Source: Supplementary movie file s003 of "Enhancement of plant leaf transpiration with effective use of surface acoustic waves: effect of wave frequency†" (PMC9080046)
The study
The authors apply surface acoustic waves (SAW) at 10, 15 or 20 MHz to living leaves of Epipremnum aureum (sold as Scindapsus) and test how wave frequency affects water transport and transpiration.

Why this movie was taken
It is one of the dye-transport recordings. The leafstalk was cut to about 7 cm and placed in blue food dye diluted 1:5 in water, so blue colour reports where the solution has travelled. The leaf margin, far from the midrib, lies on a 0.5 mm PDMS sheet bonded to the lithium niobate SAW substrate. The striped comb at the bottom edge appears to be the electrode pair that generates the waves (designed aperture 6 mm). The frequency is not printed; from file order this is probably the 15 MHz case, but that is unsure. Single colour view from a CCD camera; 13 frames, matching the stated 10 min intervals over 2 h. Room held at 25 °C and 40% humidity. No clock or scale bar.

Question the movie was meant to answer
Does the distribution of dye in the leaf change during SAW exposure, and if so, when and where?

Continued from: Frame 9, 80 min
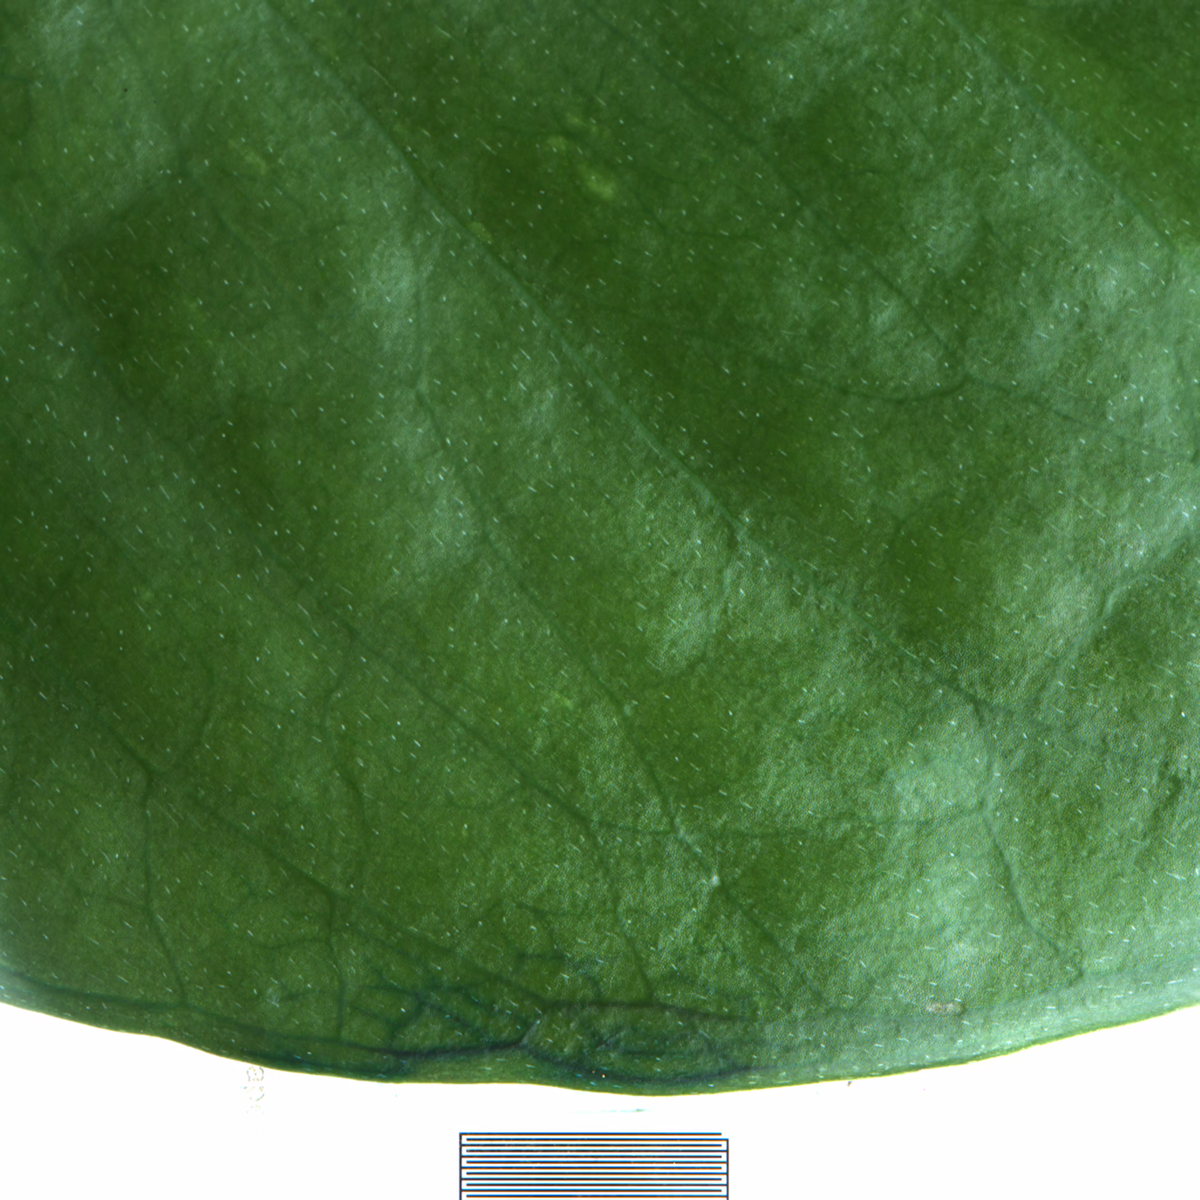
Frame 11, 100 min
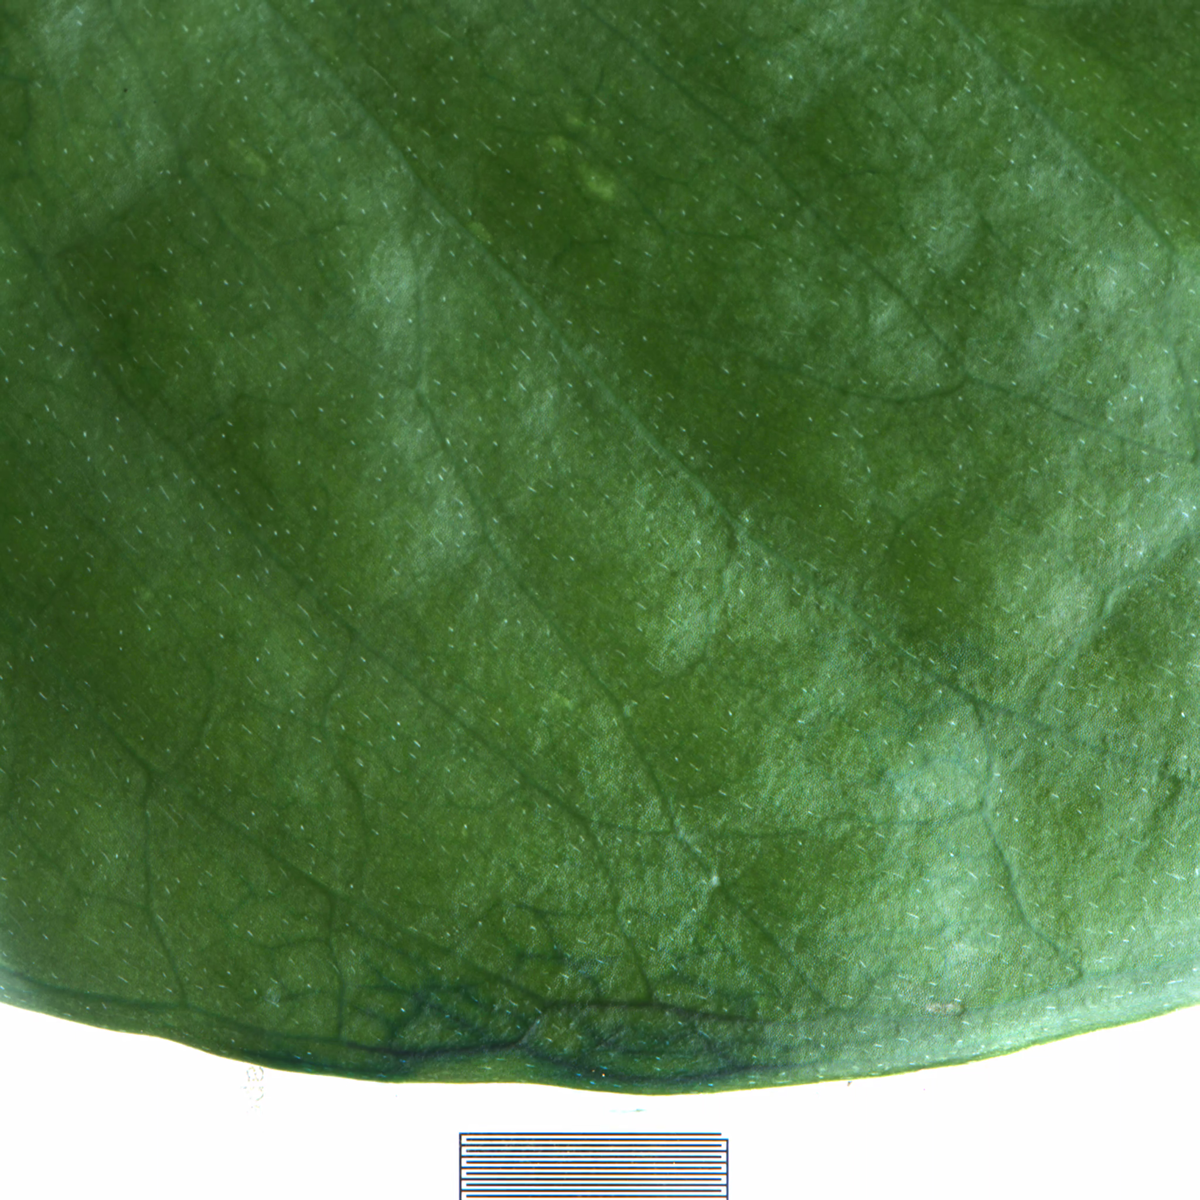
The leaf's margin facing the electrodes is still accumulating dye, now mainly by filling in a sink that already exists. Through 90 and 100 min its vein mesh deepens, and more of the small areas between veins turn dusky blue. Even the least stained parts of this zone have darkened since 80 min, which modestly strengthens the idea that dye is seeping from the finest xylem into nearby cell walls, though unresolved veinlets could produce the same shading.

Staining also creeps sideways through the connected veins, now nearly 1 mm past the electrodes' far end. Farther along that flank no dense marginal mesh forms.

A second, much weaker patch of fine veins becomes visible on that flank, roughly 7 to 10 mm inland beside a lateral vein and well outside the electrodes' width. It is very faint at 80 min and clearer by 100 min. Minor veins can therefore load with dye away from the electrodes too, probably wherever local water loss or outflow is somewhat higher. A slight brightening of the view may help it show, and cuticle glare could hide more such staining nearby.

The edge shows no new browning or collapse, so continued transpiration remains likelier than gross damage.

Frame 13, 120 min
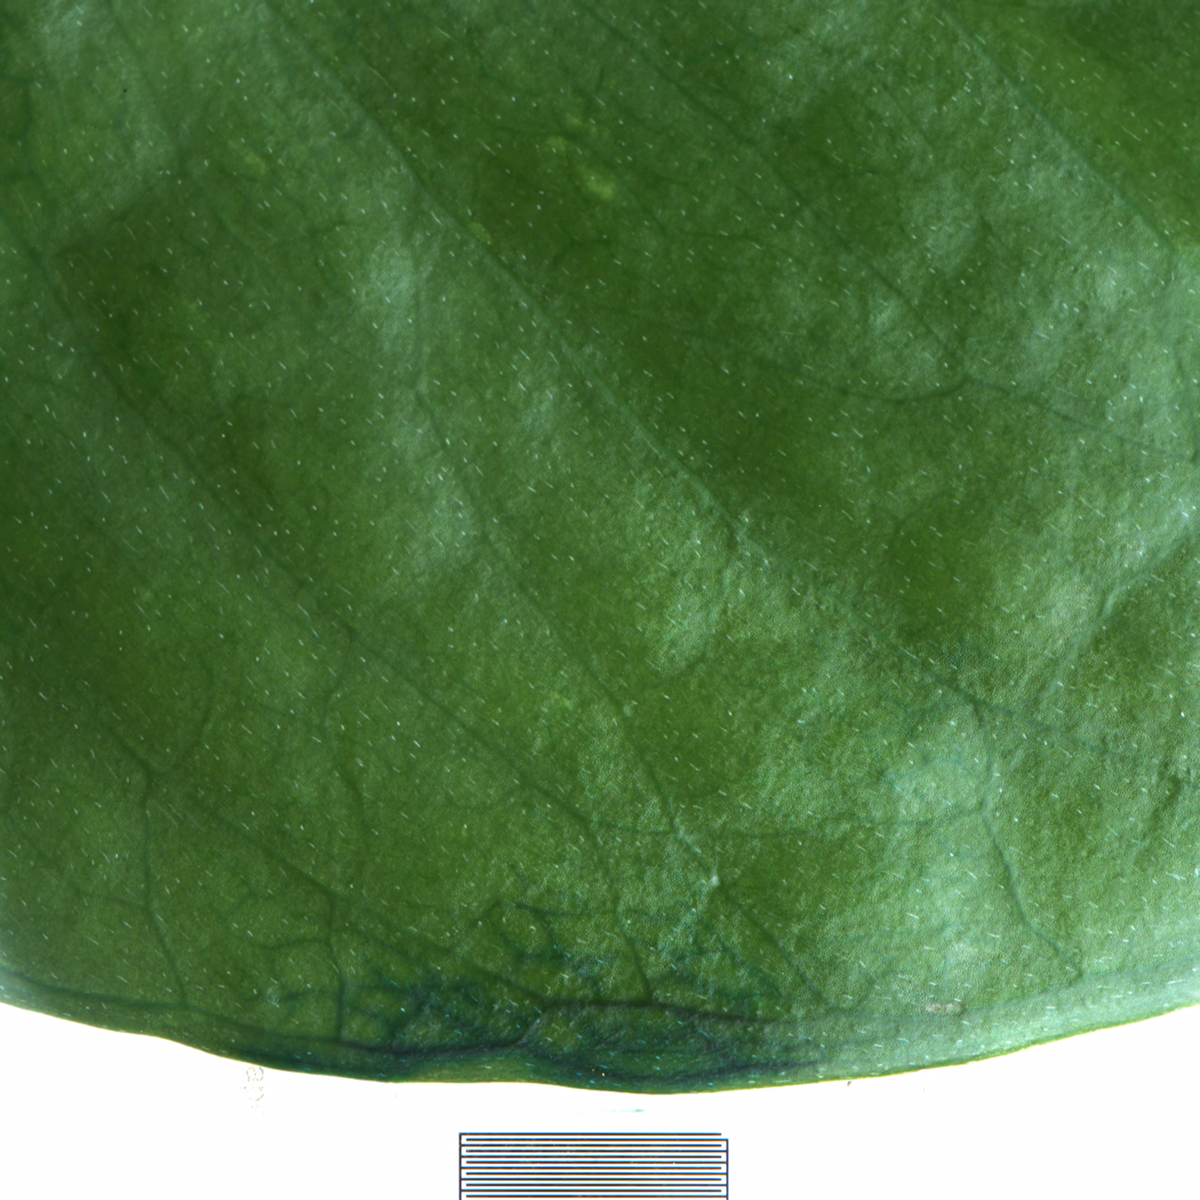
The leaf's margin near the electrodes is still taking up and retaining dye after two hours, though its spread slows at the end. By 110 min its mesh veins have thickened and merged into dusky patches, and a looping set of minor veins farther inland has darkened, carrying clear staining to about 4 mm from the edge. Between 110 and 120 min the stained zone deepens further but barely enlarges. The advance back from the edge fits terminal veins loading first, then dye collecting in the branches behind them and probably seeping into nearby walls.

Staining also creeps a little farther along the edge, to just over 1 mm past the electrodes' far end, while the rest of that flank carries dark feeding veins but no marginal mesh. On the opposite flank the stained zone keeps its reach of about 4 mm. It therefore overruns the electrodes at both ends, unequally. Spreading warmth or vibration, or sideways flow through connected veins, could explain the overrun.

The edge keeps its outline without browning, though subtle leakage cannot be excluded. A local SAW-enhanced sink remains likely, but proof needs an unexposed leaf.

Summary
The cut leaf takes up dye solution through dead xylem conduits, pulled mainly by transpiration. Water leaves the finest veins and evaporates, while membranes and walls hold back part of the dye. Staining therefore reports delivery plus retention, not water flow alone.

At 0 min no dye was visible. Between 10 and 20 min the vein network darkened across the whole visible blade, so xylem flow very probably reached both flanks and the tissue far from the electrodes. By 30 min a short marginal-vein segment opposite the electrodes began to concentrate dye, and by 40 min the stain covered most of the edge facing them and ran weakly onto one flank. Between 50 and 60 min the minor veins there formed a stained mesh, which doubled in area by 80 min. By 100–120 min it had merged into dusky patches about 4 mm deep, reaching about 4 mm past one end of the electrodes and 1 mm past the other (taking their aperture as 6 mm). The larger feeding veins changed little. A weak separate patch of fine veins also appeared inland on the far flank by 100 min. The margin became a persistent sink for dye. SAW probably contributed through warming, wider stomata or easier outflow from veins, but this movie cannot separate these. In rose leaves, SAW near 10 MHz raised local dye delivery more than local heating did (PMC5374464). The leaf edge showed no browning or collapse.

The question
Yes, the dye distribution changes. Vein staining is leaf-wide by 20 min, marginal staining starts opposite the electrodes at 30–40 min, and concentrated staining near them grows from 50–60 min and still deepens at 120 min. The 40, 60, 80 and 120 min frames show the concentration best, and the 20 min frame shows that veins elsewhere had already received dye.

The movie answers when and where clearly, but whether SAW causes the change only partly. The starting place favours a local effect. Yet nearly a third of the stained zone lies on one flank beyond the electrodes, and no unexposed leaf or SAW-off period is shown. The paper's two companion recordings also include electrodes and are no control; in the one with the finest electrode spacing, the densest stain lies mostly beside the electrodes. Here the electrode lines are about 0.13 mm apart, which implies waves near 15 MHz if wave speed is about 4 km/s, so this is very probably the 15 MHz leaf. Comparing frequencies across single, different leaves would still be weak.

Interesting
1. Feeding veins darken early and then change little, while terminal veins keep loading. The leaf may filter dye at the bundle sheath as water moves on. I am fairly confident of the pattern, less of the mechanism. Sections, or a second tracer of different size and charge, could test it.

2. The flank past the electrodes' far end has stained feeding veins but no dense marginal mesh, only a weak inland patch. Local water loss or outflow may therefore matter more than dye arrival. Confidence is moderate, because glare hides faint dye and supply may still be uneven. Moving the electrodes to that flank, with thermal imaging and stomatal conductance measurements, would test this.

3. Late staining advances inland as separate vein loops and dusky patches rather than an even front. Vein-bounded compartments may differ in stomatal opening, or dye may be leaking into walls or damaged cells. The patchiness is clear, but its cause is a guess. Stomatal imprints, cross-sections and a viability stain on the same patches could distinguish these.

